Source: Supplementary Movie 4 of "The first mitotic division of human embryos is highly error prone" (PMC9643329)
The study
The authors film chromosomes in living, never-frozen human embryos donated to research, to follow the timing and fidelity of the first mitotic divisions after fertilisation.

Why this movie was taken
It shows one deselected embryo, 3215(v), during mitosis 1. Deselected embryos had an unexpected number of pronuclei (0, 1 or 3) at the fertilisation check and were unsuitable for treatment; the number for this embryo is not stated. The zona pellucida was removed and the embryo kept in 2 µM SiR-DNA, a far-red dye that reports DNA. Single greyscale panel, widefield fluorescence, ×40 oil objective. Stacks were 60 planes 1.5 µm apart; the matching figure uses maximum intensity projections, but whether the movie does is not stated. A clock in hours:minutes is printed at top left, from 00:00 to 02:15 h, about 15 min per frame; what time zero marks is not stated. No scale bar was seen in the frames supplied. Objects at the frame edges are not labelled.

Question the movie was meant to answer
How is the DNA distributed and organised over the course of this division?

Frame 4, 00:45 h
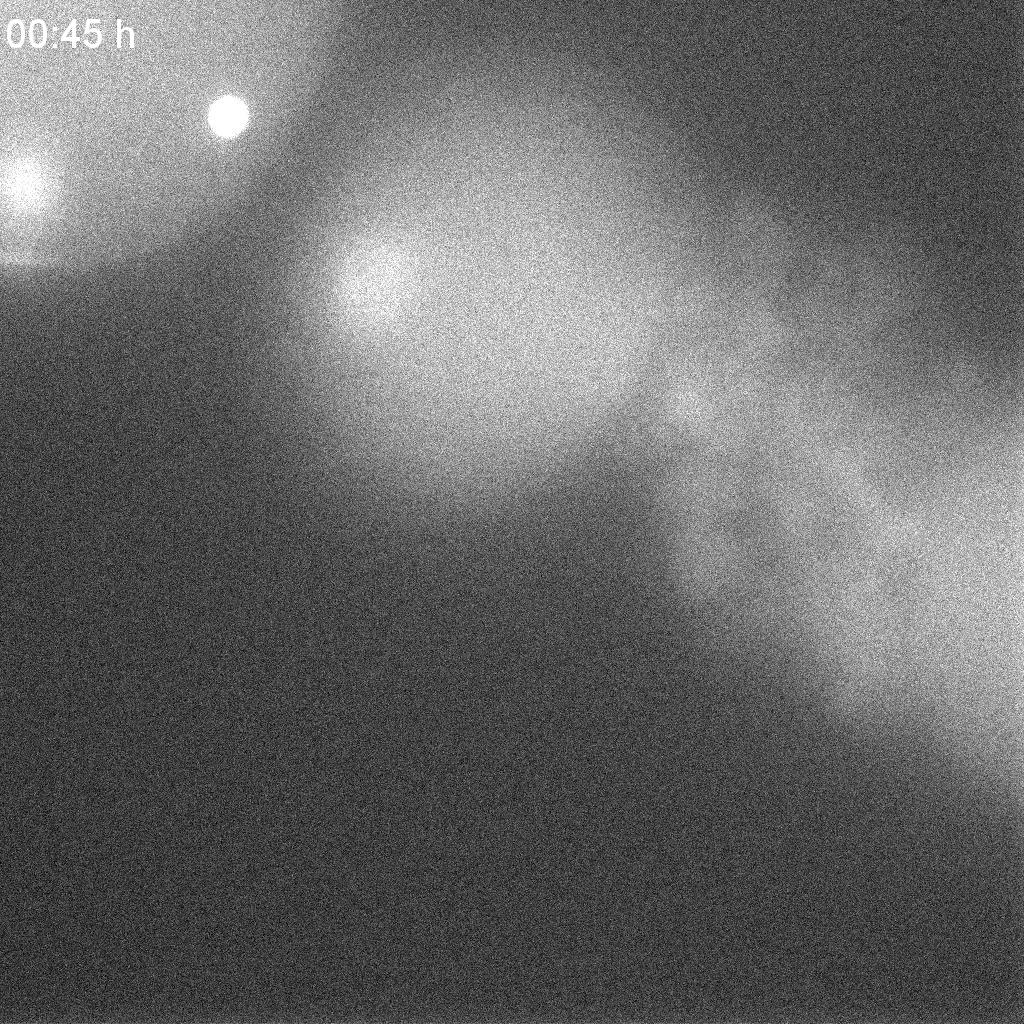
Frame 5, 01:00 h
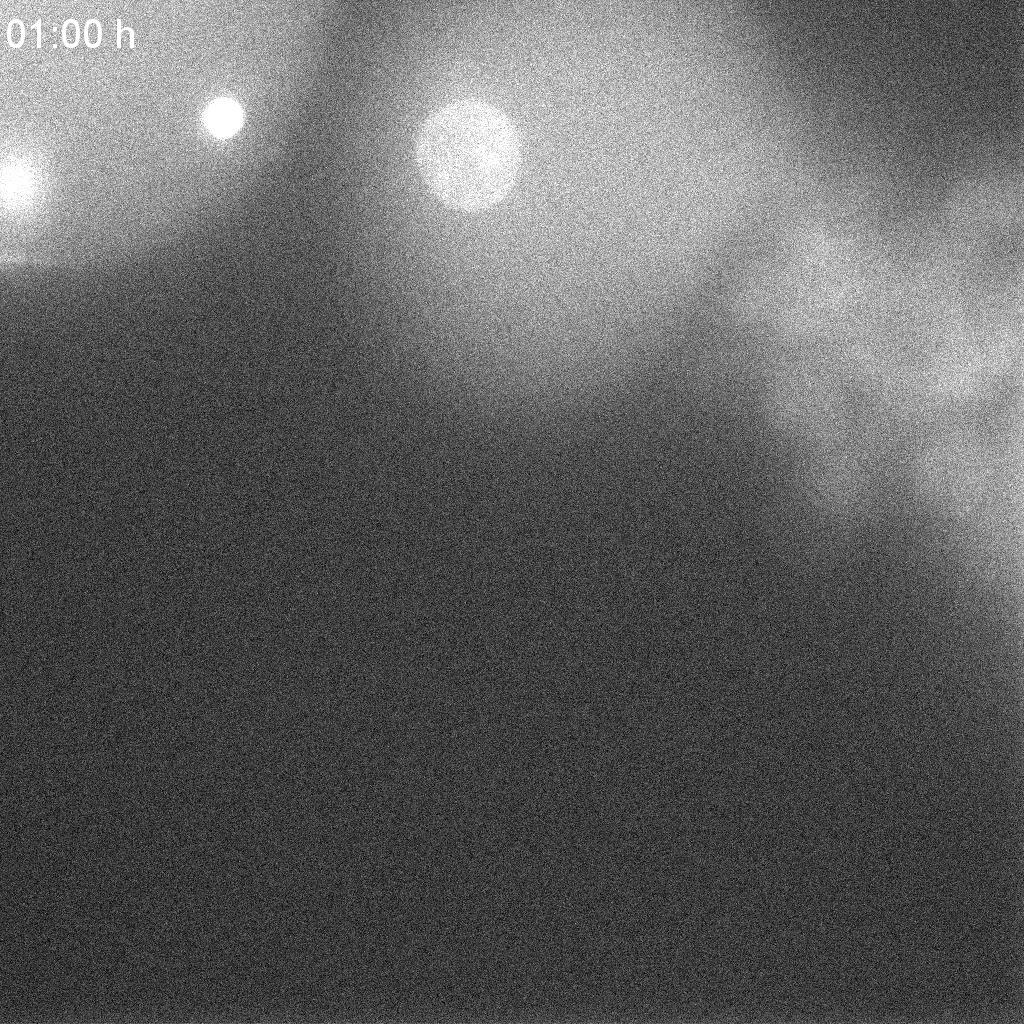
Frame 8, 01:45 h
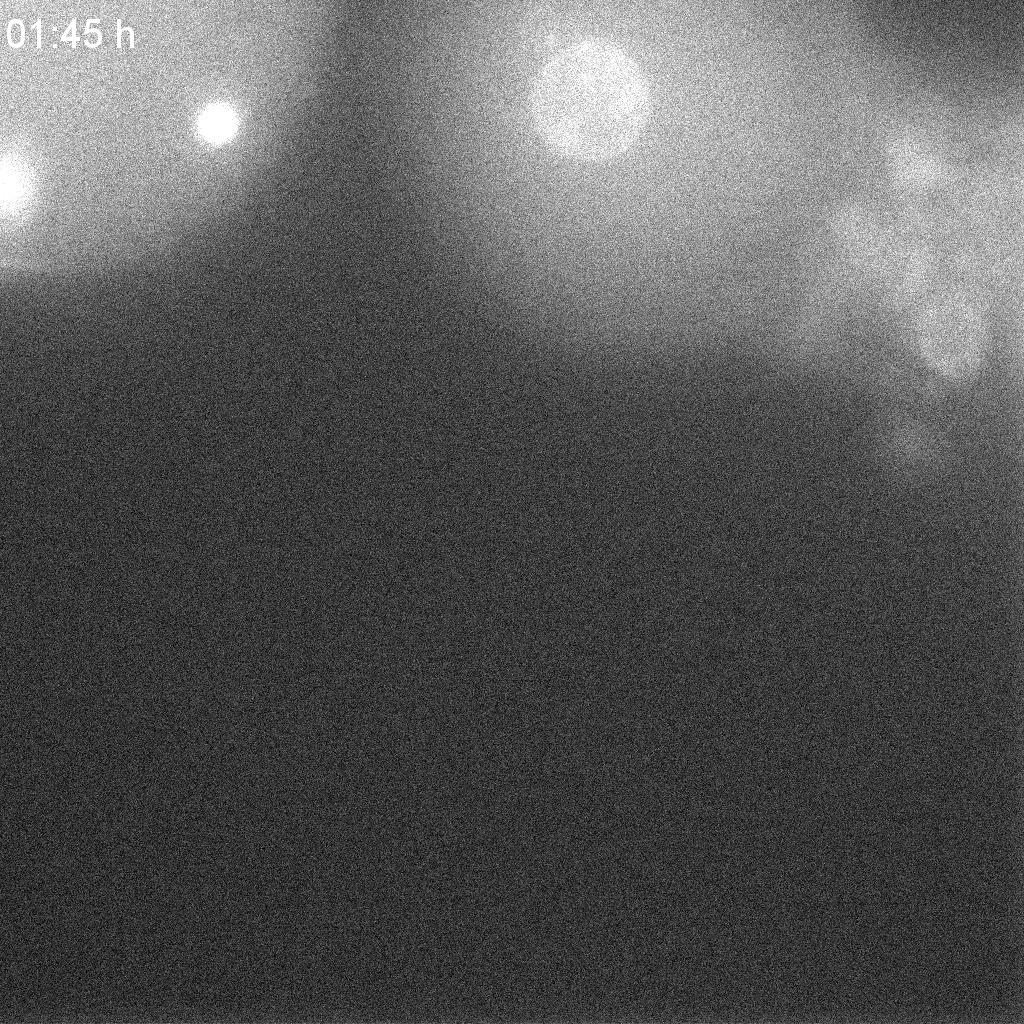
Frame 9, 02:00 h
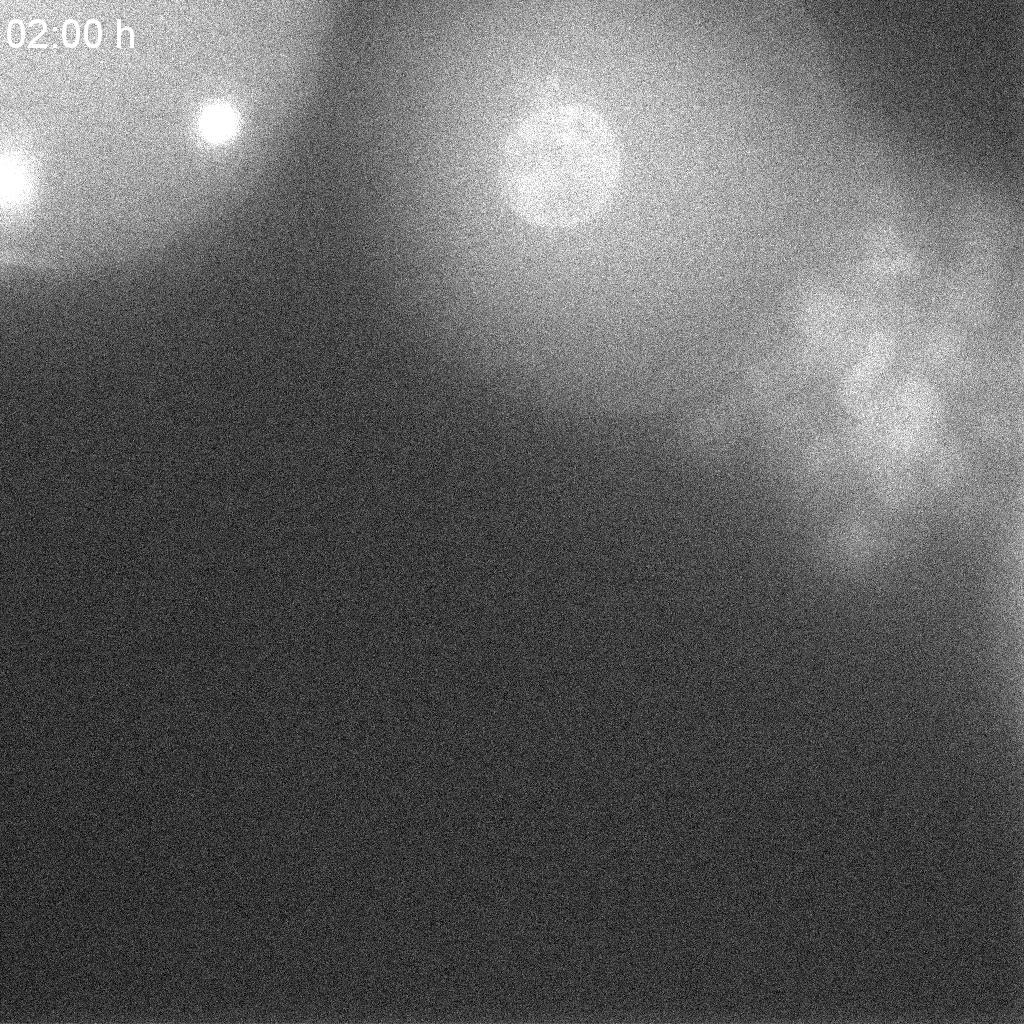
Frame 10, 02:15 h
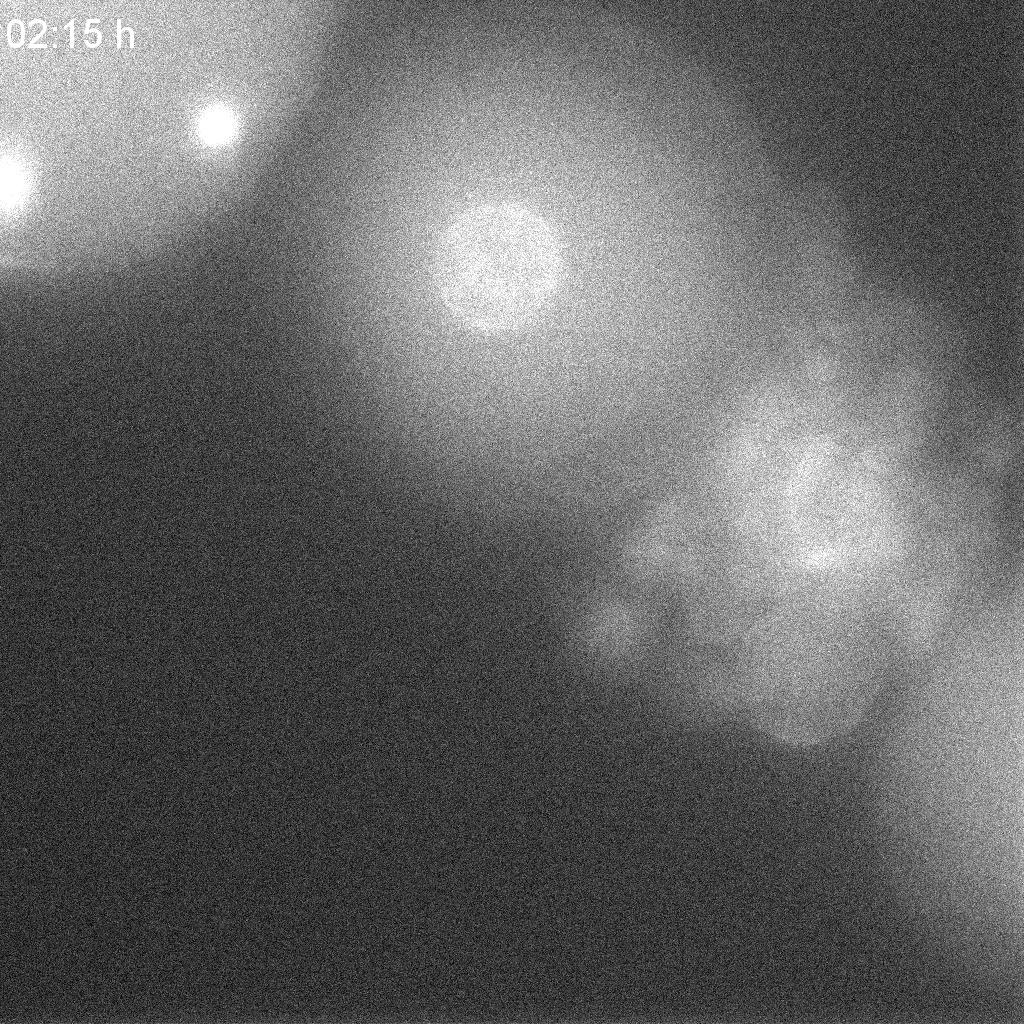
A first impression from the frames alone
Probable micronuclei lie on the polar side of the nucleus, not the midzone side. A very faint patch at 01:00 h, then two small touching bodies from 01:15 h, sit against the nucleus on the side facing the outer cortex and travel with it. They are faint by 01:45 h, one is distinct at 02:00 h and none at 02:15 h. The only early stragglers seen lay between the DNA masses, so simple midzone lagging should leave them on the opposite side. Inference: chromosomes stayed near a spindle pole and never congressed, or the nucleus turned after the stragglers arrived. Polar origin would mean an error made before anaphase, which differs from lagging at anaphase.

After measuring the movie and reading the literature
Stray DNA bodies on the nucleus's far side
In one cell of one human two-cell embryo, one or two small DNA bodies sit on the nucleus's side facing away from the division site, but a figure in the paper shows a stray body on the near side an hour earlier, and no track joins the two, so how the far-side bodies arose is untested.

A chromosome left behind at division can be wrapped in its own small nucleus, a micronucleus. One that lagged at the midzone should start on the side facing the sister cell; one that never left a spindle pole should start on the far side. The first reader saw bodies on the far side and suggested a polar error or later turning. The test that would decide, following these bodies from 00:15 to 01:15 in the full stacks, cannot be run here, so the cause is untested.

The bodies are real in 4 of the 6 frames with the nucleus in focus, in one daughter of one embryo. A ring just outside the nucleus has one clear peak at 230-264 degrees at 01:15-02:00, while the cleavage-site fragments lie at 28-40 degrees. Two bodies are resolved at 01:15 and 01:30, one at 01:45 and 02:00. The 01:00 patch is too weak to rely on, and nothing is found at 02:15. The movie behaves like one focal plane, since the kept DNA is blurred at 00:15 but sharp in the paper's projection, so disappearance need not mean loss.

Fig. 2d changes the argument. Its 00:15 projection marks a micronucleus inside this same daughter, about 15 µm from the nucleus and toward the cleavage site. It is elongated and about the size of the later pair. At 00:00 no speck is found poleward of the kept mass, in the movie plane or the eleven projected planes. The simplest account is that midzone stragglers arrived on the expected side and the arrangement then changed.

Several results weaken that account. The movie does not show the 00:15 micronucleus. A change of about 160-200 degrees is needed. Visible rotation after 01:00 is small and weakly measured. In Movie 8, 1 of 2 midzone-born micronuclei drifted about 53 degrees to the flank in an hour, the other stayed, and 0 of 2 were seen to reach the far side. A small unlabelled bump on the DNA at 00:15 is a third possible source. Polar DNA outside the projected planes is not excluded. I give relocation about 50%, edge chromatin about 25% and polar origin about 18%.

The paper reports micronuclei from lagging chromosomes in this embryo; in the parts read I found nothing on their later side of the nucleus. Micronuclei from misaligned chromosomes are known in cultured cells and from lagging chromosomes in human zygotes. What is left is one position in one daughter: by itself it does not show a polar error.

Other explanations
Polar origin, chromosomes that never congressed (about 18%). For: the far-side position, close to the original poleward direction (axis near 45/225 degrees at 00:00), and little visible rotation afterwards. Against: no poleward DNA found at 00:00 in the movie plane or in 11 projected planes, none marked at 00:15 in 18 planes. The stack has 60 planes, so DNA elsewhere is not excluded.

Chromatin at the edge of the main mass, or lobes budding at telophase, separate from the marked micronucleus (about 25%). For: an unlabelled bump on the upper right of the kept DNA in the 00:15 projection; the bodies touch the nucleus; less rotation needed (about 323 to 234 degrees). Against: the bump is at the figure's resolution limit.

Dye-positive cytoplasmic material, debris or a polar body at another depth (about 6%). For: SiR-DNA is the only marker, and fragments at the cleavage site are bright. Against: in focus with the nucleus and travelling with it over four frames.

Noise or compression (about 1% for 01:15-02:00; open for 01:00).

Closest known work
Nearest: PMC9643329 (source; opened, passages and Figs 1-3): same embryo, micronuclei formed from lagging chromosomes. Left as new: only the far-side position at 01:15-02:00, in one daughter.
PMC11199590 (opened, passages): first mitosis in human embryos; a lagging chromosome failed to merge and became a micronucleus. Passages read do not discuss which side of the nucleus.
PMC7618924 (opened, passages): human blastocysts with misaligned and lagging chromosomes and micronuclei; later stage, no position result in passages read.
PMC9066052 (opened, passages): misaligned chromosomes outside the spindle exclusion zone form micronuclei in human cell lines; the proposed route, in manipulated cultured cells.
PMC10035514 (opened, passages): in breast cancer, misaligned chromosomes form micronuclei less often than lagging ones.
PMC6972754 and PMC6505630: search abstracts only, on mouse embryos and PtK1 cells.

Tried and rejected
Tracking the 00:15 micronucleus through frames 2-4 failed: nothing compact apart from blur in the nucleus and one spot at the cell edge. Nuclear texture as a rotation fiducial gave small forward turns, but mirror controls nearly matched for 01:30-01:45 (0.57 against 0.54) and 01:45-02:00 (0.62 against 0.59); longer gaps were inconsistent (5 to 9: -12 degrees; 6 to 9: 162 degrees at 0.47 against 0.45), and 02:00-02:15 was uninformative. In Movie 8 the second micronucleus stayed near the line between the nuclei, from about +5 to about -20 degrees over 40-43, which speaks against general relocation; a later blob at frame 44 could not be assigned. Movies 1 and 3 were too blurred after division to score side, and Movie 2 dims with no trackable micronucleus. In Movie 7 a small body at the embryo edge is probably a polar body and was not counted.

